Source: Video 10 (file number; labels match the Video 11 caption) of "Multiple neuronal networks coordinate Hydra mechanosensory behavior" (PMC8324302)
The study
The authors press on Hydra vulgaris in a microfluidic chamber, image calcium in neurons or epitheliomuscular cells, and cut away body regions to test their role in the response to touch.

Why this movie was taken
It is the "footless" preparation. About the lower third of the body (peduncle and basal disk) was removed 6–12 h earlier; hypostome and tentacles remain. Endodermal epitheliomuscular cells express GCaMP7b (green, brighter when calcium rises). Dashed blue square: whole-frame ROI. Dashed circle: the valve (400 µm) that presses on the animal. Below: stimulus times (grey vertical lines) and mean ROI fluorescence (blue), with a moving time bar. Protocol: about 20 min without stimulation, 60 min with the valve on 1 s and off 30 s, then 20 min without. Playback about 100×; no clock or scale bar.

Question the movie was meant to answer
How does epitheliomuscular calcium activity in an animal without its foot behave with and without mechanical stimulation?

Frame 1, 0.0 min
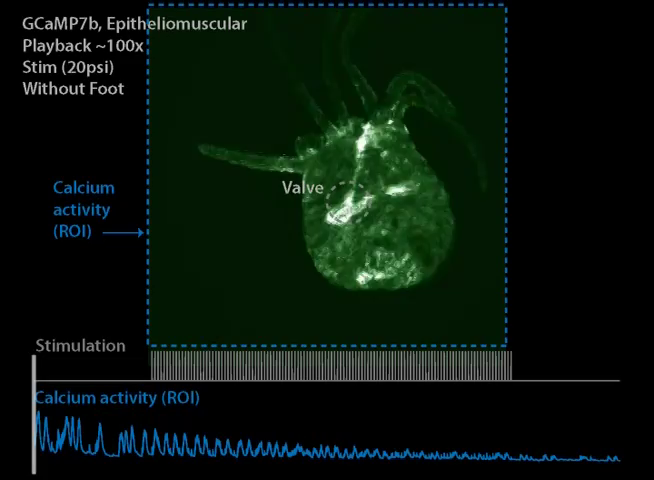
This Hydra is a two-layered tube, ectoderm outside and endoderm inside, in which the epithelial cells are also the muscle. Endodermal cells carry circular muscle processes and ectodermal cells longitudinal ones. From other work, gap junctions couple these cells and nerve nets drive them, so calcium can rise almost together along the body during contraction bursts. Neurons are concentrated around the hypostome and in the peduncle. Here the peduncle and basal disk are gone, so the experiment asks whether the remaining oral and body-column tissue can sustain spontaneous contractions and answer the valve's presses.

The time bar stands before the first stimulus, so any activity now is spontaneous. The body is short and rounded, partly because a third is missing and probably also because it is contracted, while several tentacles remain extended. Endodermal GCaMP7b is moderate across the column and strong near the head, in streaks at mid-body including beneath the unpressed valve, and at the cut aboral end. One frame cannot separate raised calcium from folded or thickened endoderm, or from wound-related signal. The printed trace has large early peaks that shrink on a falling baseline; bleaching could contribute, so peak height alone is a poor measure of muscle activity.

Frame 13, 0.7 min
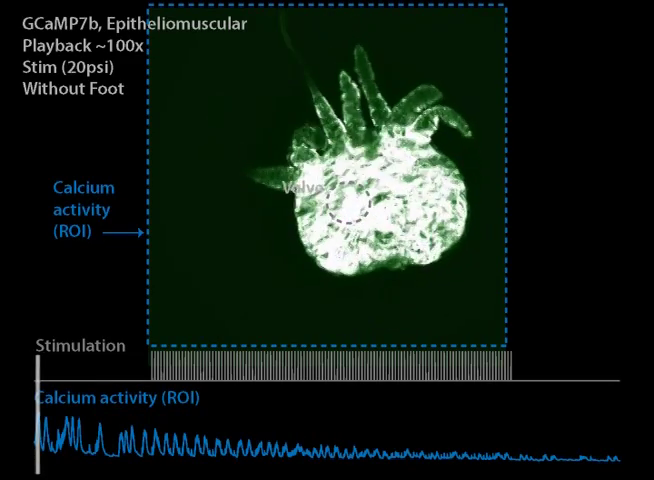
The footless animal fires a spontaneous contraction, well before the first press, so the missing peduncle and its neurons are not needed for this event. Endodermal GCaMP7b stays near baseline at 0.2 min, then by 0.3 min rises steeply through most of the column while the body shortens and broadens, its cut end flattens and indents, and the tentacles shorten and thicken. The oral shoulder lags and joins by 0.7 min. That lag may reflect recruitment over successive pulses, but sampling is too sparse to trace a wave.

Folding packs endoderm more densely, but so large a jump with modest shape change points mainly to calcium. In other work both muscle layers activate together in contraction bursts. Here the unlabelled ectoderm's longitudinal fibres probably overpower the endoderm's circular ones, driven by remaining body-column or hypostomal neurons and spread through gap junctions.

The starting posture, which I called probably contracted, was relatively relaxed.

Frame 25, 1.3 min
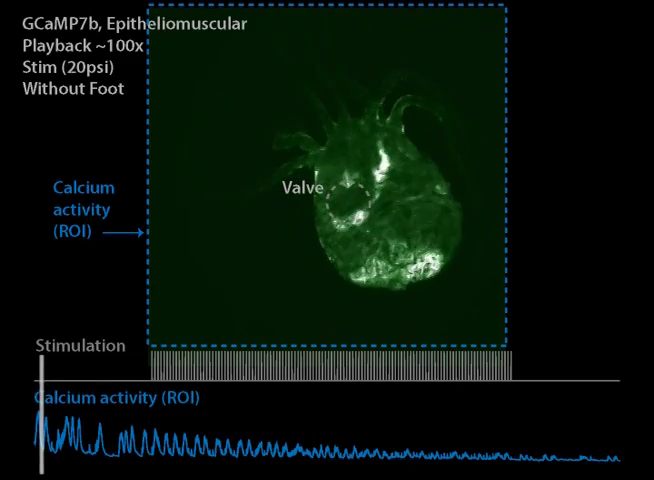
The contraction burst ends and the footless animal relaxes, still before any press. Endodermal GCaMP7b stays high at 0.8 min, then collapses across most of the column by 1.1 min, so the cells stop being excited and clear calcium nearly together, as expected of a gap-junction-coupled sheet whose drive has stopped. Shape follows: at 1.1 min the column is still broad though much dimmer, and only by 1.2-1.3 min does it lengthen and narrow, with the indented cut end rounding out and the tentacles thin again.

With little endodermal calcium left, this lengthening is probably largely passive, through elastic recoil of the mesoglea and redistribution of gut fluid as the longitudinal muscle lets go, rather than strong circular contraction.

Signal persists at the cut end and in mid-body streaks, much as at the start. That favours a standing source, such as folded endoderm, gut contents or, at the cut end, wound-related calcium, over part of the burst.

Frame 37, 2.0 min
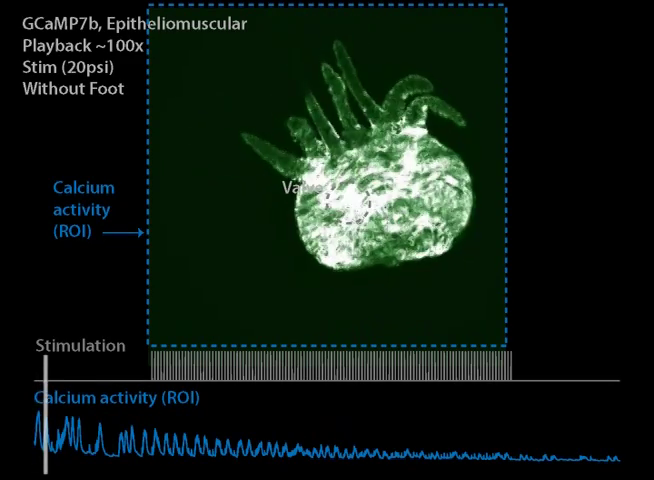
The footless animal fires a second spontaneous contraction burst, still well before the first press and roughly 1.4 min after the first began. The remaining tissue can therefore start bursts repeatedly.

The column is relaxed and dim at 1.6 min. By 1.7 min it has already shortened and broadened, and its cut end has flattened, while endodermal GCaMP7b is only moderately raised. By 2.0 min calcium has climbed much further with little extra change in body shape. Calcium probably builds over successive pulses because each arrives before the endoderm clears the last, while ectodermal longitudinal muscle, unlabelled here, does most of the shortening early. Slow GCaMP decay and denser endodermal folding could add to the rise.

The outer tentacles have shortened by 1.7 min and the central ones only by 2.0 min, so recruitment around the head is staggered. Tissue at the outer tentacle bases is among the brightest early on, so the oral lag I described in the first burst is not a fixed rule.

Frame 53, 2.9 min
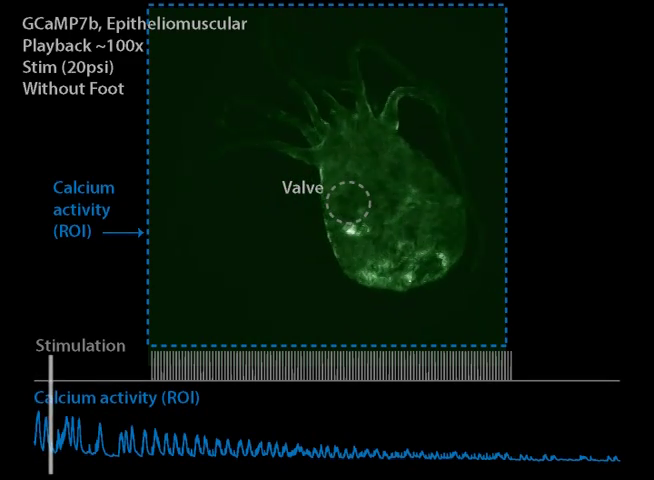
The second spontaneous burst ends and the footless animal relaxes again, so the remaining tissue can stop a burst as well as start one. Endodermal GCaMP7b is only slightly lower at 2.2 min, with the body still fully contracted, then falls steeply by 2.4 min and is near baseline by 2.6 min.

Relaxation is staggered. The tentacles are already long and thin at 2.4 min, while the column is still broad. The column lengthens mainly by 2.9 min, and its oral part tapers first while the cut end stays wide. Tentacle muscle probably lets go sooner, or simply has less tissue and fluid to move.

The oblique mid-body streak fades and disappears as the column stretches, which suits a fold of endoderm opening out or slowly clearing calcium. I earlier called the mid-body streaks standing sources; that now fits only the patch just aboral to the valve, along with the cut end, where wound-related calcium remains possible.

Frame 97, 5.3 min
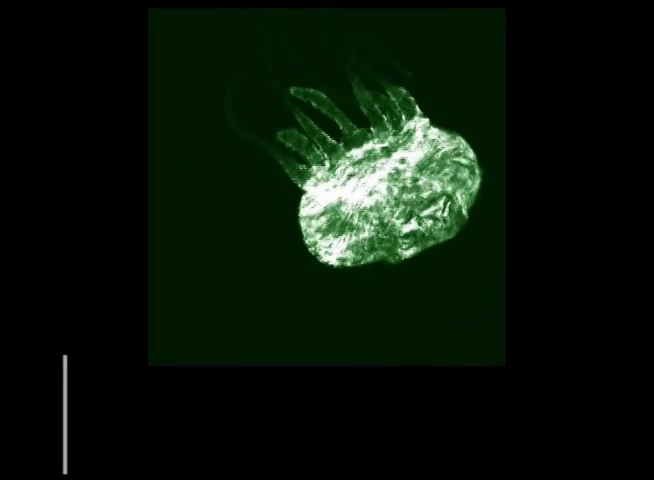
The footless animal builds a third spontaneous contraction in steps, still before the first press. The column re-extends fully by 3.7 min, then shortens and broadens abruptly. Endodermal GCaMP7b gives a first modest pulse at about 4.2 min, which partly subsides by 4.4, then climbs from 4.9 min to reach saturating signal over much of the oral half by 5.3. The printed trace shows the early pulse as a separate small peak. Repeated drive therefore probably adds up: the first pulse already comes with full shortening, presumably through unlabelled ectodermal longitudinal muscle, while endodermal calcium becomes strong only after further pulses.

Before this, a narrow band of endoderm across the mid-body brightens at 3.3 min while the rest stays dim, so activity can probably stay local between bursts. The band persists in the stretched column at 3.7 min and links to the patch aboral to the valve. This weakens my idea that stretching simply opens a fold. Local circular-muscle activation is plausible, but no clear waist forms.

Individual tentacles also thicken and brighten at different times from the column, which suggests partly independent control, although focus may contribute.

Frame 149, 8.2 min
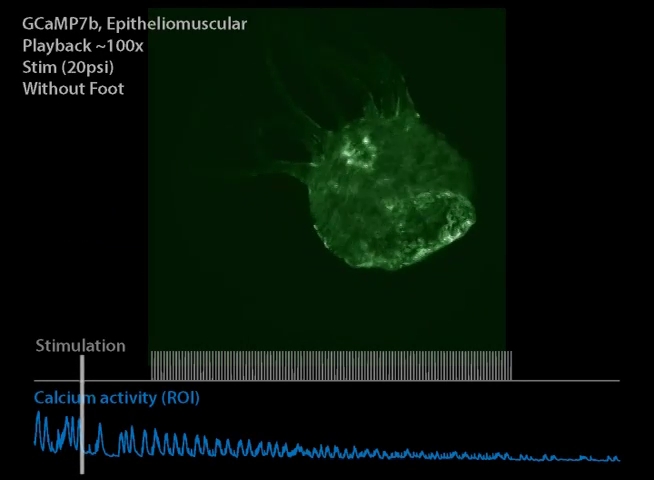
The footless animal ends its third contraction and fires two more in quick succession, still well before the first press. Endodermal GCaMP7b is high at 5.8 min, low by 6.3, saturating at 6.8, low at 7.3, high again at 7.7 and low by 8.2. The fluorescence trace shows these as separate peaks about 1 min apart. The remaining tissue can therefore drive rhythmic contractions without the foot, presumably from body-column or hypostomal neurons.

Between contractions, calcium clears but the column stays rounded, so the next one starts before slow passive re-extension finishes. The tentacles recover faster, and by 8.2 min they are long and thin.

During peaks the oral column is brighter than the cut end, through stronger oral drive or thicker tissue. In each dim phase a bright rim surrounds the cut end, supporting a standing source such as folded or wound-associated endoderm. A patch near the tentacle bases becomes distinct by 7.3 min and persists, possibly local hypostomal activity or folding.

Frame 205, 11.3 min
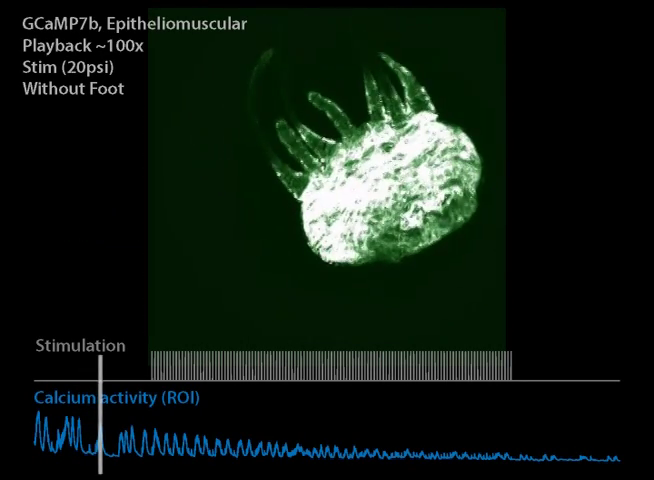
The footless animal goes quiet for about two and a half minutes, then builds another spontaneous contraction, still before any press. The remaining tissue therefore paces itself irregularly, alternating close-spaced contractions with pauses.

The pause is not inactivity. Column endoderm stays dim while the body lengthens by 9.3 min, rounds up at 9.8 and stretches furthest by 10.3. The rounding without a clear endodermal rise probably reflects a weak pulse in unlabelled ectodermal muscle. Several tentacles thicken at 9.3 min, re-extend, and then one alone shortens and brightens at 10.3, strengthening the case for partly independent tentacle control.

By 10.8 min the column is short and GCaMP7b rises in mid-body patches while the tentacles remain long; by 11.3 the column nearly saturates and most tentacles have shortened. Here the column leads the tentacles, with the cut end dimmest.

The patch near the tentacle bases draws out lengthwise as the column stretches, favouring folded endoderm or gut contents, though local activity remains possible.

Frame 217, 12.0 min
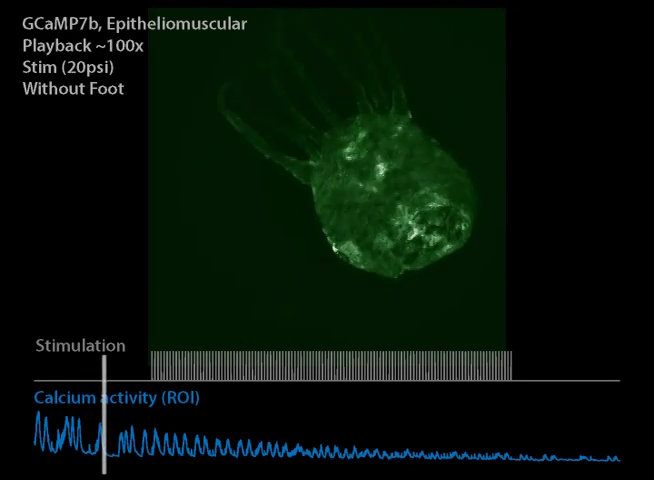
The footless animal ends this spontaneous burst and relaxes, still before any press. Endodermal GCaMP7b starts to fall after 11.3 min, is roughly half down at 11.6 and mostly cleared by 11.8, while the column stays short and the tentacles are only beginning to recover. Calcium clearance thus takes about half a minute and leads the change of shape, again suggesting that excitation stops across the coupled sheet and mechanical recovery follows passively.

At 11.4 min the fading endoderm shows streaks running across the body axis, the direction of its circular muscle processes. Transverse wrinkling of the shortened column could produce the same pattern, and the streaks are largely gone by 11.8 min. By then the tentacles are long and thin; the column is rounder, but has lengthened only slightly by 12.0 min.

One patch at the aboral margin stays bright at 11.8 min, then fades, probably through slower local clearing, although movement could contribute. The spots near the tentacle bases and the rim around the cut end persist more steadily, further supporting standing sources there.

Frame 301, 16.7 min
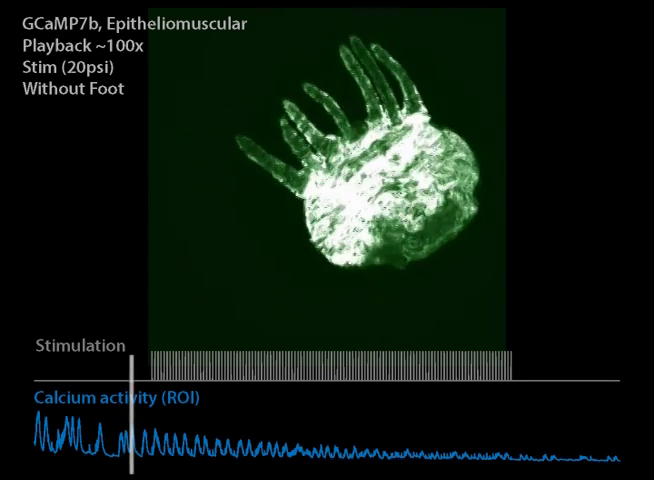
The footless animal rests for over two minutes, then fires three spontaneous contractions in two minutes, still before the first press. Column endoderm stays dim while the body lengthens to its longest, about 2.4 times its width, by 14.4 min. During this rest, two neighbouring tentacles shorten, thicken and brighten at 13.6 min, then re-extend, so tentacle muscle can act without the column.

At 14.7 min the long column has become short and bright within about 13 seconds, so this burst starts abruptly rather than building in steps. GCaMP7b returns to baseline at 15.3 min and a second burst follows at 15.6; in both, the tentacles remain long. A third burst at 16.7 min saturates much of the column and shortens all the tentacles. Column and tentacles are therefore recruited separately, and only the third event engages both, perhaps because drive from hypostomal or body-column neurons builds up. Calcium is lowest at the cut end in the later bursts, possibly because coupling or drive is weaker there.

I called the spots near the tentacle bases standing sources, but they fade, and single spots appear mid-body at 13.6 and orally at 14.3 min, which better suits shifting gut contents or brief local calcium events.

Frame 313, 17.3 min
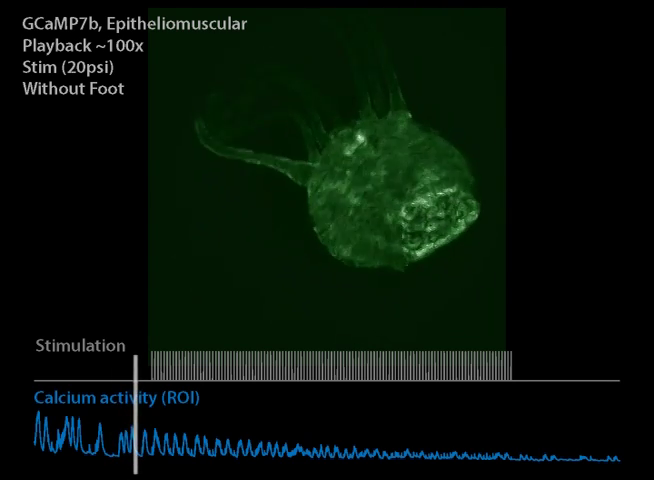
The footless animal ends this contraction and relaxes, still before the first press. Endodermal GCaMP7b only begins to fall at 16.8 min, lingering longest in the oral half. It is far lower by 17.1 min and nearly uniformly dim across the column by 17.3, consistent with drive ceasing and calcium being cleared throughout the coupled sheet. The tentacles are already long and thin by 17.1 min, while the column remains rounded, so its mechanical recovery again lags calcium clearance.

The cut end takes part in the burst but more weakly and with a slower return. Its signal peaks with the column at 16.7 min, at little more than half the flank's brightness, then declines while the flank falls much further, so that by 17.3 min its mottled surface and rim outshine the rest. It therefore looks dark at the peak and bright on relaxation only by contrast. Weak coupling or drive, thinner endoderm and wound tissue that clears calcium slowly could each contribute, and the surface also turns as the column relaxes. A spot near the tentacle bases is distinct again, so those spots can recur there.

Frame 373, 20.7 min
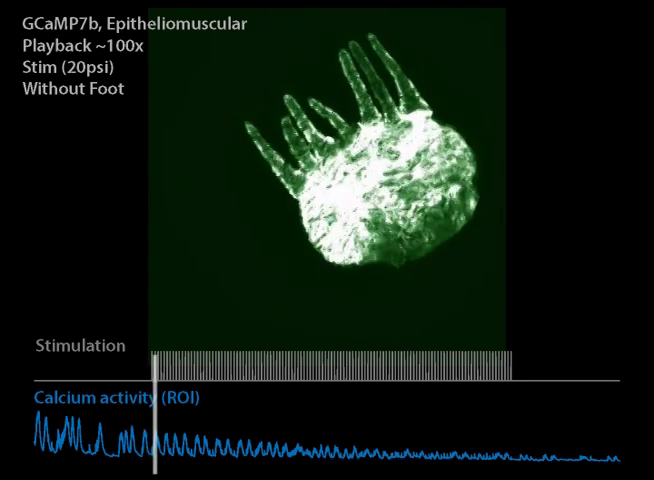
The footless animal fires one more spontaneous contraction, relaxes, then contracts again as the presses begin. The spontaneous event appears to start orally: at 18.4 min, with the column still long, one tentacle shortens and GCaMP7b rises at its base, along the adjacent flank and in upper-column patches. By 19.0 min column and tentacles are engaged. In other work, neurons at the tentacle base and neck can fire before the rest of the body circuit as a contraction starts, more readily under stronger blue light (PMC8144215), so early oral drive is plausible. Calcium is low again by 19.6 min, and the column has partly lengthened by 20.0 min.

The first press comes at about 20.1 min. By 20.2 the column has rounded up with its endoderm still dim; GCaMP7b rises by 20.4, and at 20.7 min the column is near-saturated and all tentacles have shortened. The press may have triggered this contraction, and its timing fits, but a gap of about 1.8 min also fits the spontaneous rhythm and similar rounding occurred earlier without touch, so one event cannot show a touch response.

The cut end brightens and fades with the column at 18.9-19.3 min, only less strongly, and it keeps a visible rim on relaxation.

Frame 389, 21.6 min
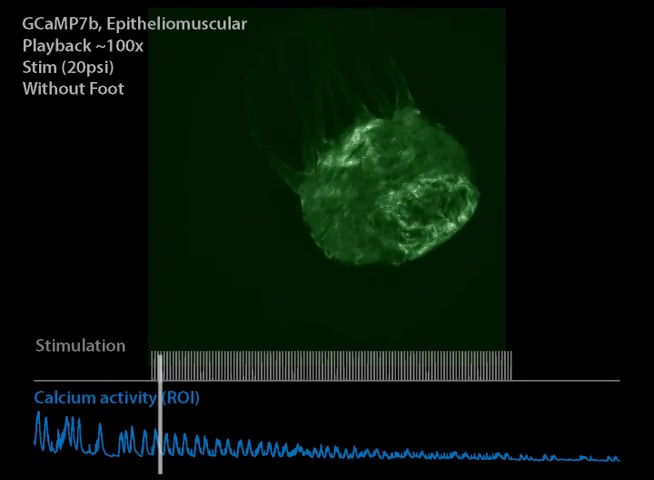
The footless animal ends this contraction and relaxes although the presses continue, so repeated touch neither holds the muscle contracted nor evokes a full contraction each time. At one press every half minute, about two fall in this interval, yet endodermal GCaMP7b declines stepwise: still high at 20.9 and 21.1 min, about half down by 21.3 and low across most of the column by 21.6. The coupled endoderm may be briefly refractory, or the remaining circuit may respond only to some presses. The slower decline than in some earlier bursts could reflect further weak pulses. The tentacles lengthen from 21.1 min while the column stays rounded, as in unstimulated relaxations.

The cut end rises with this burst, to about half the flank's signal, and falls along with it, ending as a ring around a darker centre that stands out against the dim column. Its prominence on relaxation therefore comes from the column dimming further, and no delayed calcium rise is visible there. The patch near the tentacle bases also outlasts the contraction.

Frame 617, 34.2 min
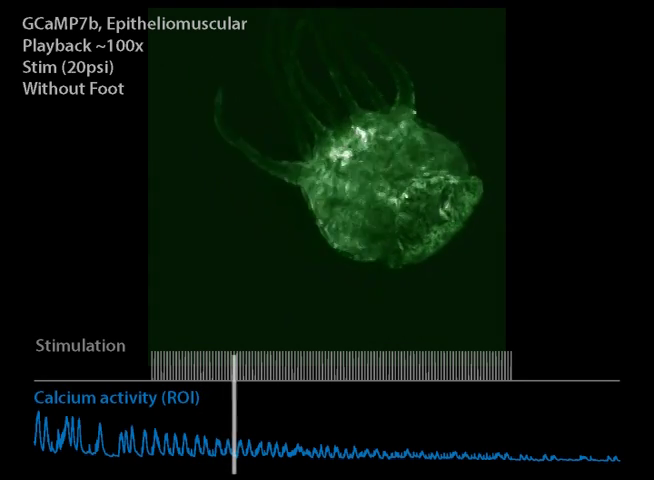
While presses continue, the footless animal settles into a steady cycle of contraction and partial relaxation. Seven bursts occur between 22.4 and 33.1 min, 1.3 to 2.2 min apart and about 1.8 min on average, against three to four presses per burst, with none of the multi-minute pauses seen earlier. Presses may be cutting pauses short while slow recovery of the remaining circuit limits how often it fires. However, the last intervals before stimulation were similar, and a footless animal recorded without presses shows the same median interval at this stage, so spontaneous rhythm alone remains possible.

Successive bursts recruit nearly the same regions: one flank of the column and the opposite tentacle bases saturate and all tentacles shorten. The cut end rises less in each, so its recruitment is fading. Between bursts the tentacles lengthen but the column stays rounded, probably because slow passive re-extension is interrupted, or because some muscle tone persists.

A small oral patch among the tentacle bases brightens alone in several gaps, at 23.3, 25.1, 28.7 and 32.4 min and again at 34.0, sometimes just before a burst but not reliably so. It is probably local endodermal activity near the hypostome.

Declining trace peaks could reflect weaker responses, but bleaching remains a sufficient explanation.

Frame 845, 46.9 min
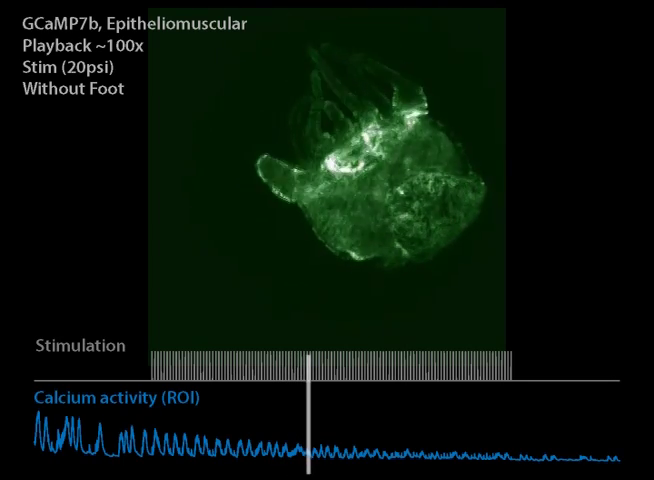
The footless animal keeps contracting under repeated presses, with seven whole-body bursts between 35.3 and 45.1 min, 1.1 to 2.2 min apart. In each, the oral and middle column brightens strongly and nearly all tentacles shorten, then lengthen again; the column stays rounded throughout, as expected if activity returns before it can passively re-extend. The cut end adds progressively less to these bursts, though a patch within it lights independently around 36.2-36.7 min.

Activity between bursts is increasingly local. Endoderm among the tentacle bases brightens as a patch at 36.2 and 37.6 min and as a clear ring at 39.3-39.8, while the column stays dim; each time a whole-body burst follows within about a minute. At 46.4-46.9 min the ring or crescent lights strongly with a few tentacles but does not reach the column. Its position and shape suggest endoderm of the hypostome around the mouth, whose local activity may sometimes recruit the body. One outer tentacle is still stubby at 46.9 while most others have lengthened, so its muscle probably remains active or was recruited separately.

The display brightens relative to the trace: near-saturation persists while printed peaks shrink, so brightness cannot show weakening responses.

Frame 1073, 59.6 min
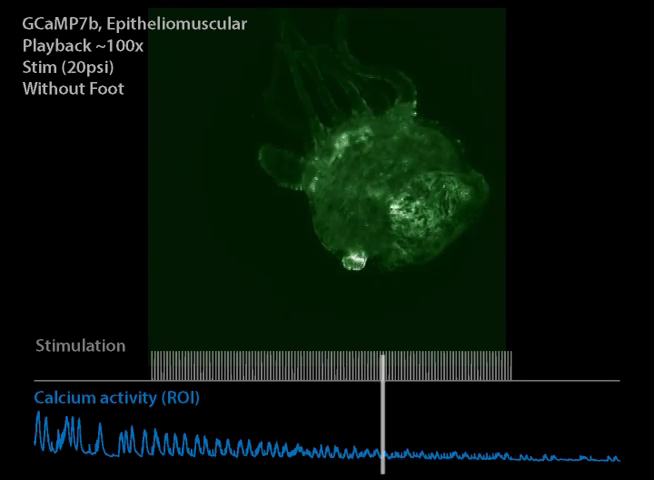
The footless animal keeps firing strong bursts under the presses, eight of them between 48.0 and 58.4 min, 1.1 to 2.2 min apart. In most, the column saturates from the tentacle bases to the mid-flank and the tentacles shorten and thicken; by about half a minute later endodermal GCaMP7b is low. The mid-column patch at 57.3 min is what remains of one such burst as calcium clears. The cut end no longer joins: its signal stays flat while the flank rises two- to threefold, so wound tissue has probably lost coupling, responsive endoderm or reporter. It looks brightest at 59.6 min only because the column is then dim. One outer tentacle re-extends and shortens again apart from its neighbours.

The oral ring takes part in the burst at 53.1-53.3 min and tentacle-base endoderm lights alone at 57.8-58.0, just before the last burst, so activity near the hypostome still sometimes leads the column.

A bright spot on the aboral margin at 47.6 min becomes a protruding knob by 49.6 and stays bright while the column cycles, becoming larger and rounder. It is probably herniated or extruded, calcium-loaded tissue no longer well coupled to the sheet; pressure from contractions or presses could be the cause.

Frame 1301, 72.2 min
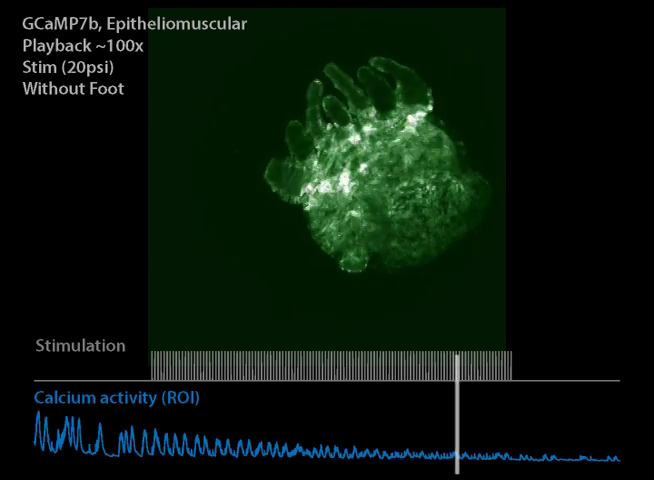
The footless animal still contracts as a whole under the presses, but less regularly, and endodermal activation is now weighted toward the head. Larger bursts come at 60.0, 63.8, 66.2, 68.9, 71.1 and 72.0 min, with weaker ones between, and nearly four minutes separate the first two although presses continue. In these bursts GCaMP7b is strongest around the tentacle bases and along the same oral flank, while the cut end does not respond. A hypostomal or upper-column drive site is plausible, though thicker endoderm there could contribute.

Single tentacles shorten and brighten alone in the gaps, for example at 62.4 and 70.0 min, so tentacle control remains partly independent. A band of oral endoderm lights at 64.9-65.3 min and breaks into discrete spots by 65.8; a strong burst begins within about 15 seconds, so these spots immediately precede a whole-body event, though they may not cause it. The column outline barely changes through these cycles, so most visible movement is in the tentacles, probably because the column is already held short.

The flank knob stays attached but dims to a faint rim by 72.2 min, so my picture of it as steadily calcium-loaded no longer holds. Its cells may be recovering or losing reporter.

